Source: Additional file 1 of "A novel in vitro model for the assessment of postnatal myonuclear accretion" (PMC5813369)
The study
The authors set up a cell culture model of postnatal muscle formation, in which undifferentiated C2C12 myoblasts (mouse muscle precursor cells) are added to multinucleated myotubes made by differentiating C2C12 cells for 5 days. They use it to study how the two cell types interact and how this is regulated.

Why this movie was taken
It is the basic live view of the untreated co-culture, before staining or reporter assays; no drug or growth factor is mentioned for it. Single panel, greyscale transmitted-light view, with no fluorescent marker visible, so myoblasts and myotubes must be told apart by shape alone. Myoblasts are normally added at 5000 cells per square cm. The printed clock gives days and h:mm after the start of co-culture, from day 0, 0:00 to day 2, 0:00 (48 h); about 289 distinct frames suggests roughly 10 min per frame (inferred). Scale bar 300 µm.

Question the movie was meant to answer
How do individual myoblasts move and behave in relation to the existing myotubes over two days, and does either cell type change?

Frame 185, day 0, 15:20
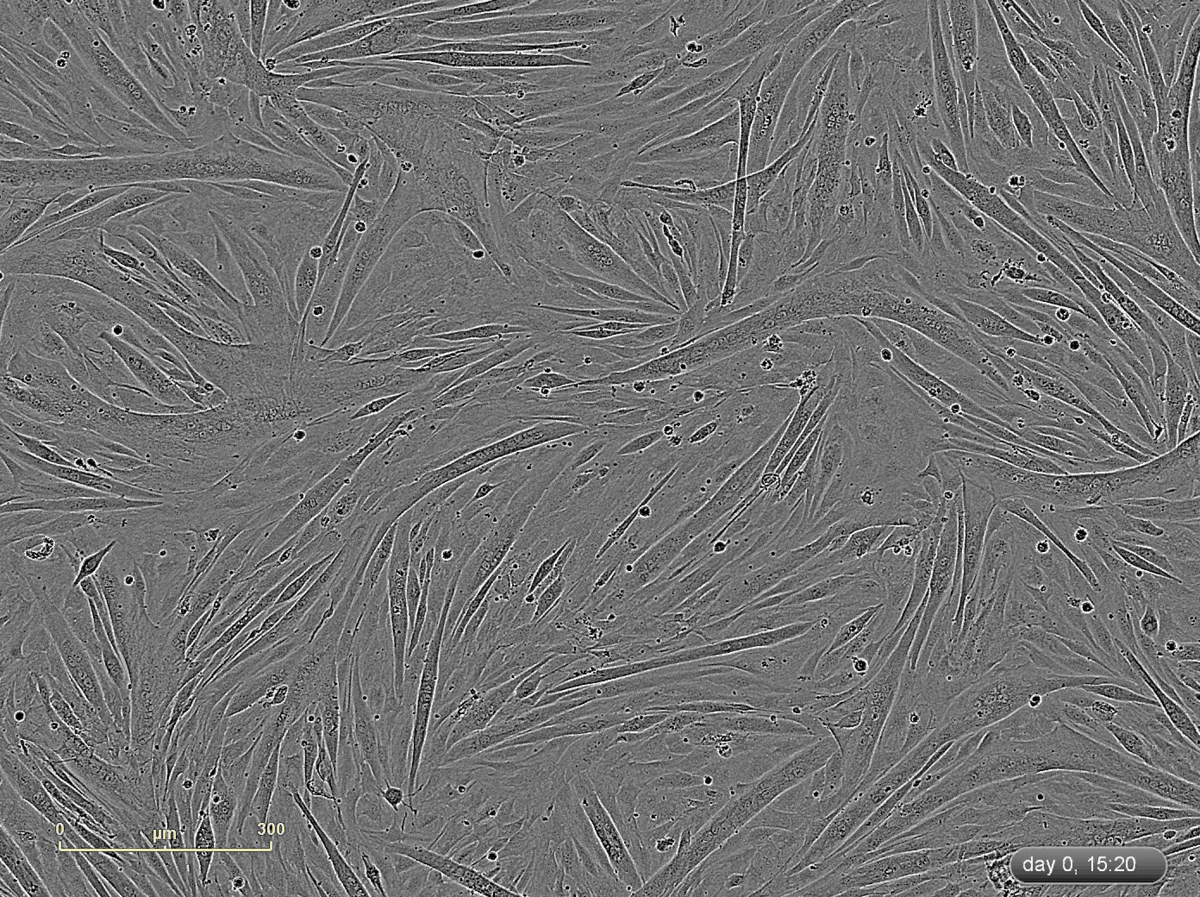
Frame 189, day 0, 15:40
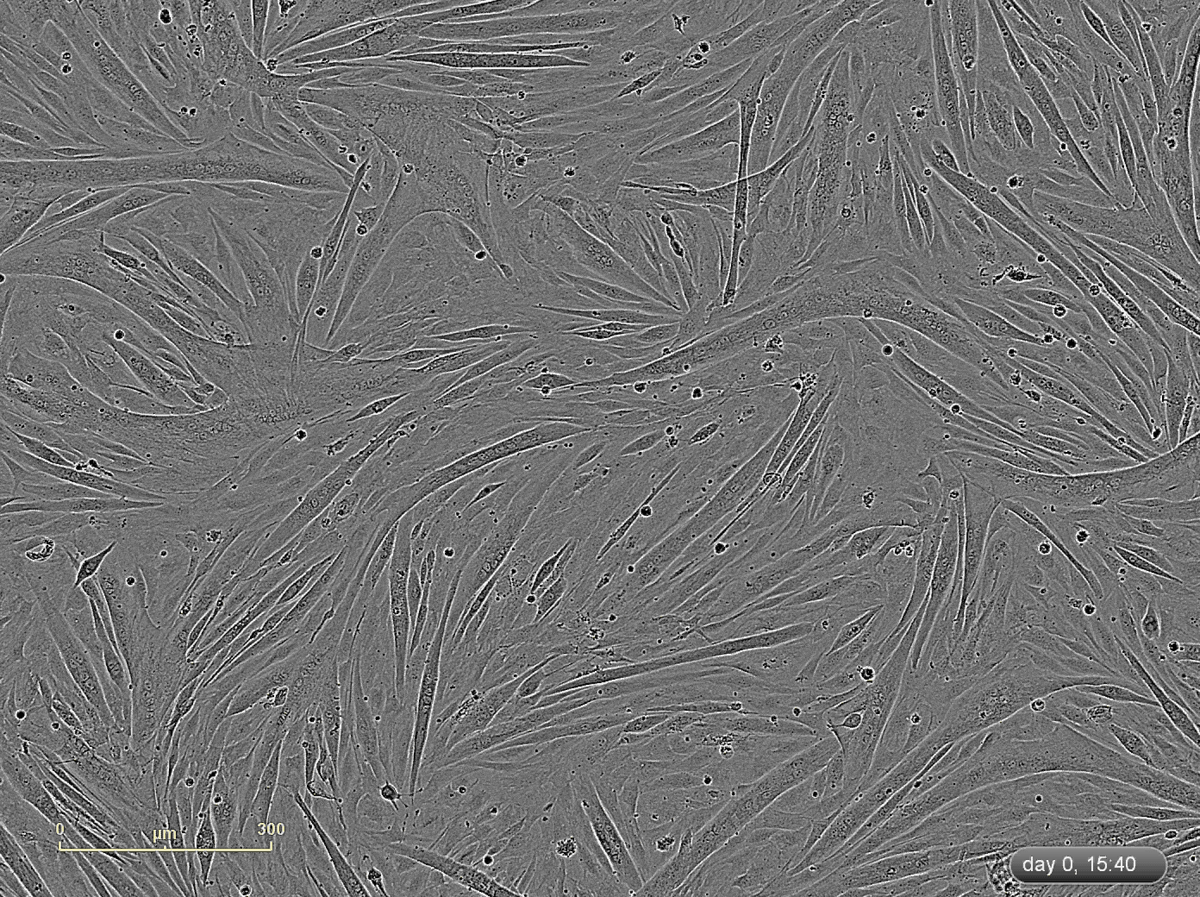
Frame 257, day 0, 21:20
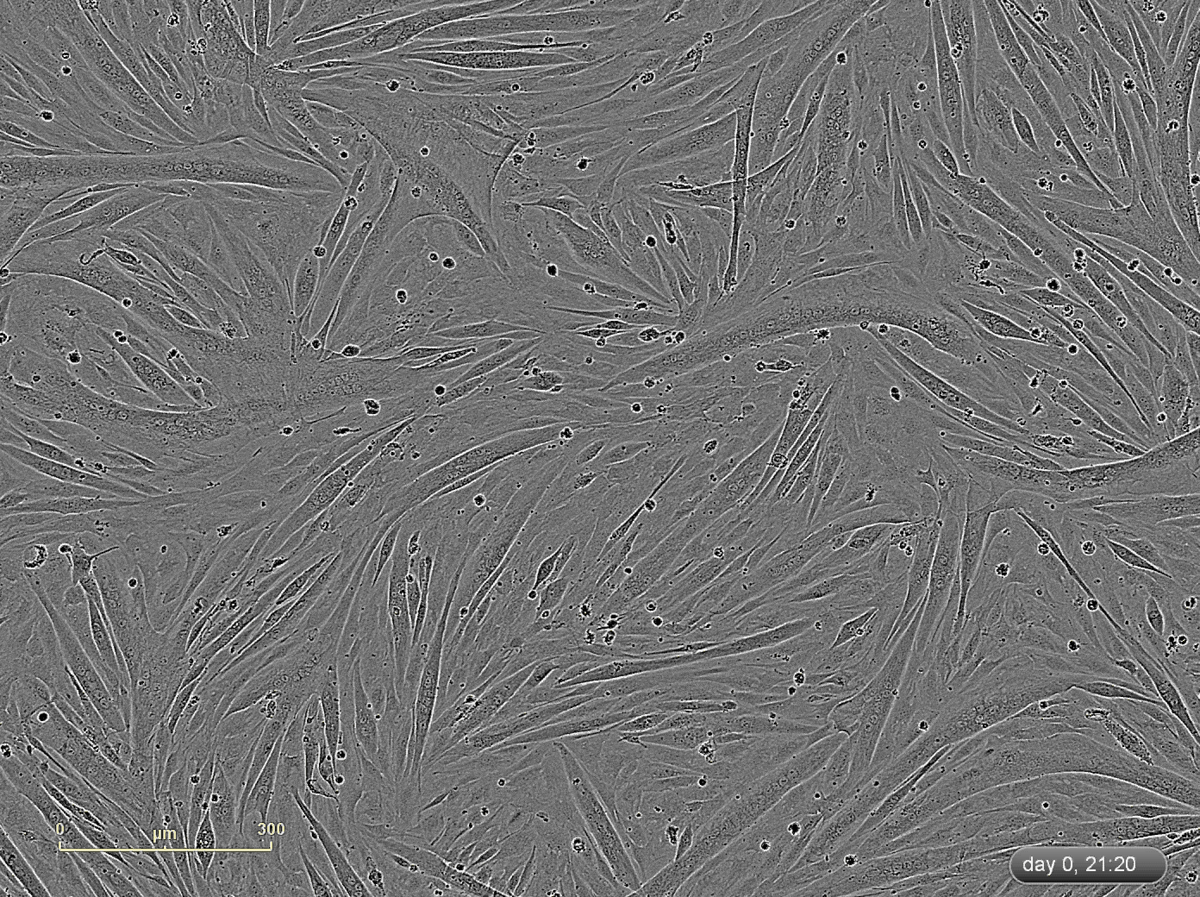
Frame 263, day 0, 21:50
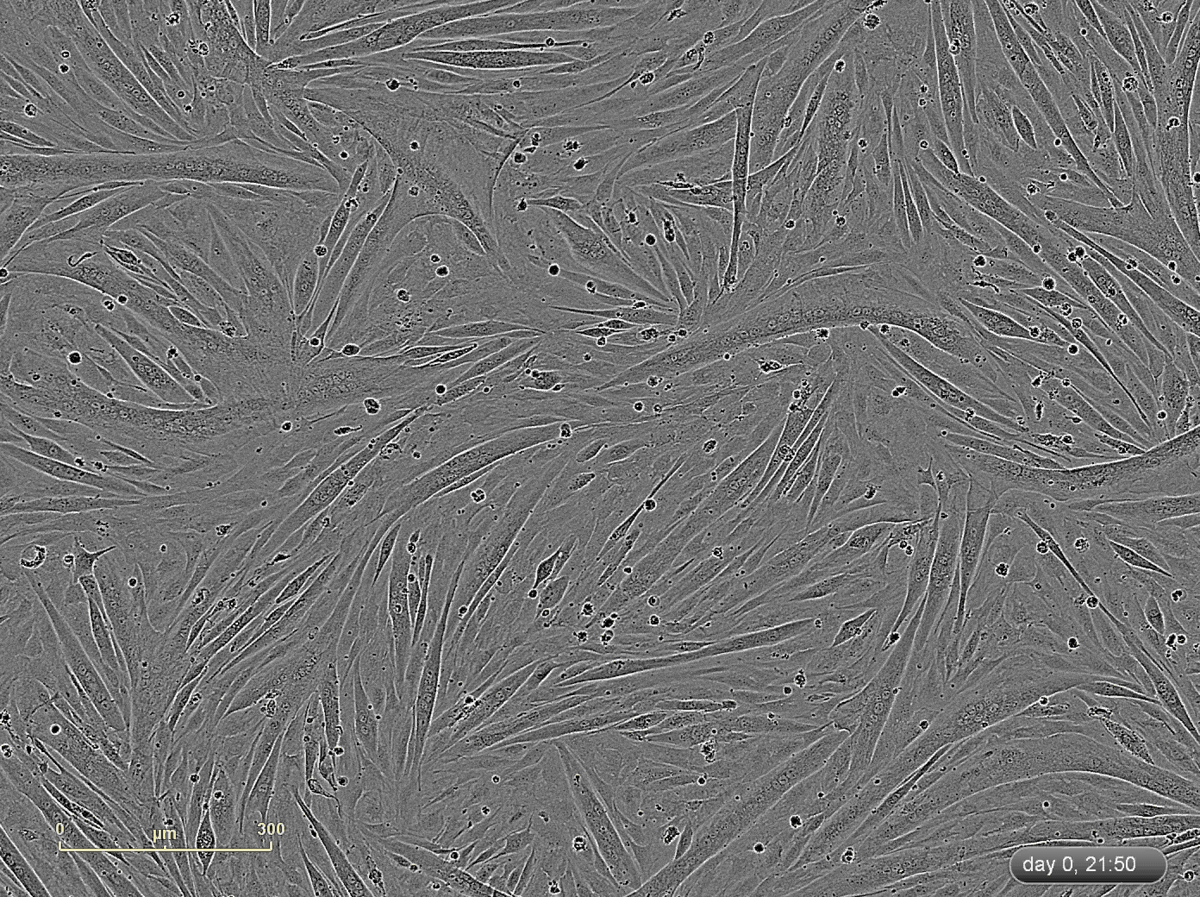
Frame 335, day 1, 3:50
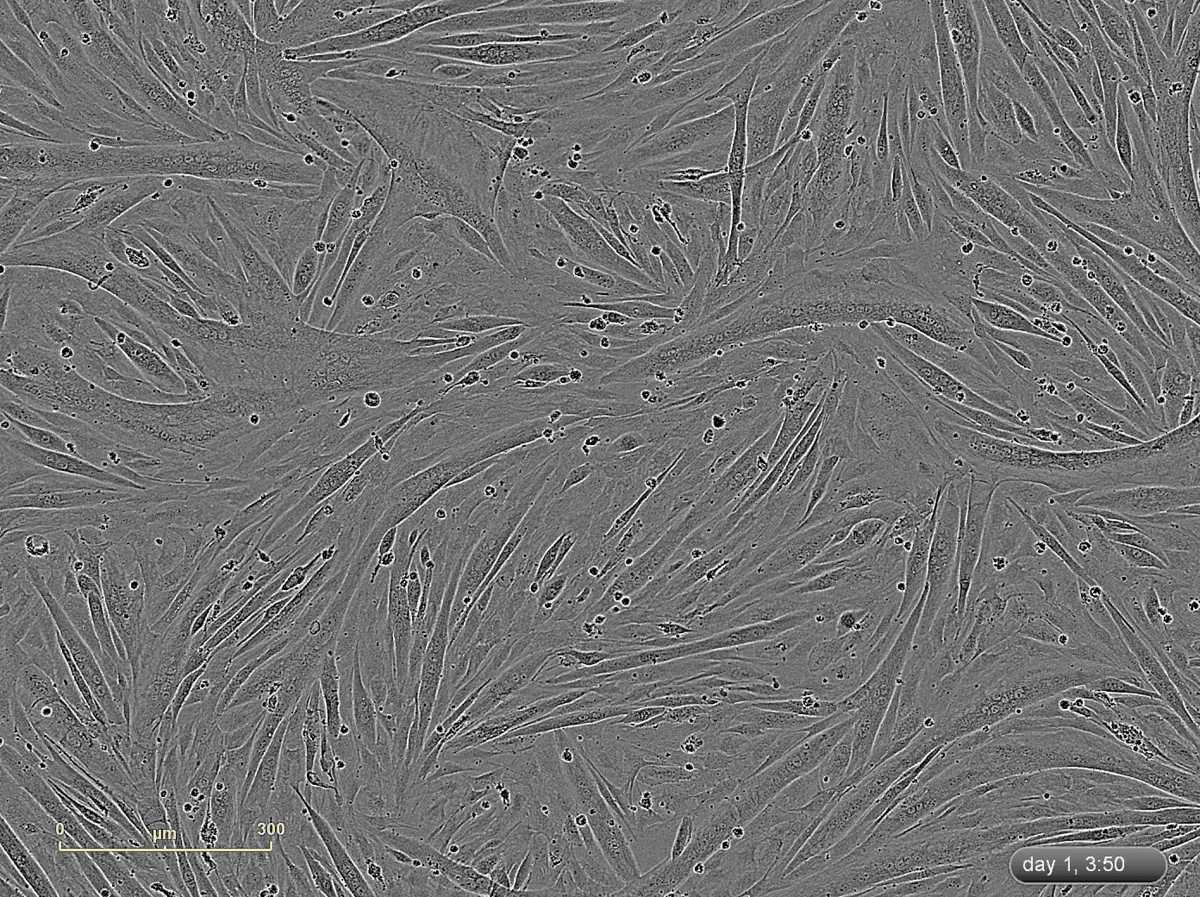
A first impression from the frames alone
A thin arc and spindle-like cells above the branched myotube give way to a broad pale band: possible lateral merger. Seen in frames: at about 16:25–19:10 a thin arc runs parallel to and above the tube, separated by a gap. A spindle lies there near 20:30–21:50 and folds show by about day 1, 0:40. By 3:25–4:45 the gap has become a broad pale granular band adjoining the dark cord that contains the nuclei. The earlier notes favour a returning sheet or an overlying flat cell. Inference: side-on merging of one or more flat cells is a third option, and is the best-placed candidate in this movie for nuclear addition. The boundary is too faint to decide.

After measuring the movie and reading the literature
Pale band is probably the tube's own body
In one large curved muscle tube, a pale strip that looked like neighbouring cells merging with it was most likely the tube's own body, left exposed as its inner edge and some of its nuclei shifted away.

The first reader saw a thin arc and spindle-shaped cells above a large curved myotube give way to a broad pale band, and proposed side-on merging of flat cells. The proof either way, a membrane or cytoplasm label in section, cannot be had from this unlabelled movie. The measurements that can be made favour something simpler, in this one tube.

The arc is the tube's own convex outline. By frame 100 it joins the tube edge on both sides and the strip lies inside it. In frame 1 the same area is within a broad web, although a large oval there could belong to an overlapping flat cell, so the earliest state is less certain.

The strip then becomes conspicuous because the opposite side moves. From frame 172 to 297 the convex edge shifts 2-6 px and the concave edge 12-17 px the same way, widening the tube at 6 of 6 reliable positions. Eleven nuclei were tracked backwards and forwards; seven returned to their start. The three central ones moved 15-18 px with the concave edge. Of the four to the left, three moved 3-8 px and one moved 6 px the opposite way. Band texture, tracked identically, stayed within 3 px at five of six usable points and became smoother. New material arriving from above should have moved or roughened it.

The spindles flatten outside the border. The one candidate nucleus at the margin stays outlined in place from frame 268 to 570 and never joins the row.

Several results are weaker or opposed. Border contrast exceeded every comparison window at 14 of 17 times but not at frames 165, 380 and 400. A single-column trace at x=880 showed no widening, and the right side remains undecided because another cell's edge lies there. Automatic nuclear counting failed, so the lack of nuclear addition rests on inspection and tracking. A thin cell above or below the strip cannot be excluded.

The passages read in the source paper report fusion generally and do not describe this event. Fig. 1 shows dye-mixed hybrids in other fixed cells and Fig. 2 puts hybrids near 10% of control tubes; Figure S1 was unavailable. Labelled movies elsewhere show fusion at a protrusion with mixing of contents. Nuclear repositioning along myotubes is known.

Seen: movement of one edge and three central nuclei away from a nearly still edge. Untested: what drives it. Lateral merger is not supported; what remains is ordinary remodelling of one tube.

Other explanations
1. Side-on fusion of a flat cell (about 6%). FOR: spindles lie against the border and lose contrast; border contrast drops below some comparison windows at f380-400. AGAINST: the strip predates them; they flatten above the arc. The one candidate nucleus followed, a mottled oval at x 860-888, y 267-292, stays outlined at the margin from f268 to f570 and never joins the row (0 of 1). No dye-mixing test possible.
2. A flat cell over or under the strip makes up the band (about 8%). FOR: one flat cell does overlap the right margin; a large oval lies inside the web at frame 1. AGAINST: the strip is bounded by an edge continuous with the tube outline at f100-198.
3. Returning sheet (about 1%). At x=850 the upper edge moves inward by 27 px from f5 to f231 and does not re-advance.
4. Alignment artefact: unlikely. Edges shift by different amounts after registration, and a dark streak at x about 845 in the band stays fixed (tracked 1 px).

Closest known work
Nearest opened: PMC5640514 (passages): nuclear spreading along C2C12 myotubes through nuclear-envelope microtubules. Same: myonuclei repositioned inside a tube. Different: here the shift is sideways, towards a concave edge, in one tube and without labels.
PMC8693863 (passages): labelled time-lapse of myoblast-myotube fusion, at a single protrusion with cytoplasm and membrane mixing. It shows the positive evidence missing here.
PMC10482382 (passages): actin cables at concave and focal adhesions at convex edges of epithelial colonies. An analogy in another cell type.
Not opened, search abstracts only: PMC12527913 (curved epithelial edges) and PMC6162274 (nuclei and concave valleys).
Left as new: only an unreplicated description of sideways nuclear shift in one curved tube.

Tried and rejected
Automatic ring counting of nuclei failed: too few with one template, many false rings with another, so no count of added nuclei is claimed.
My first report said ring-shaped nuclei filled the web almost to its upper border at frame 1; the enlarged view does not support that strength and it is withdrawn.
4 of 11 nuclear tracks failed the return test (errors 3.6-16 px), including seeds at x=865 and 893, and are not used; one band point failed too.
A dark speck crossing to the row at f278-314 is about 5 px and not ring-shaped; its automatic track stuck.
Column tracking at x=820 jumped by f480. In a check the upper trace at f147 (x>=860) and f346 (x<=810) left the arc and is not used.

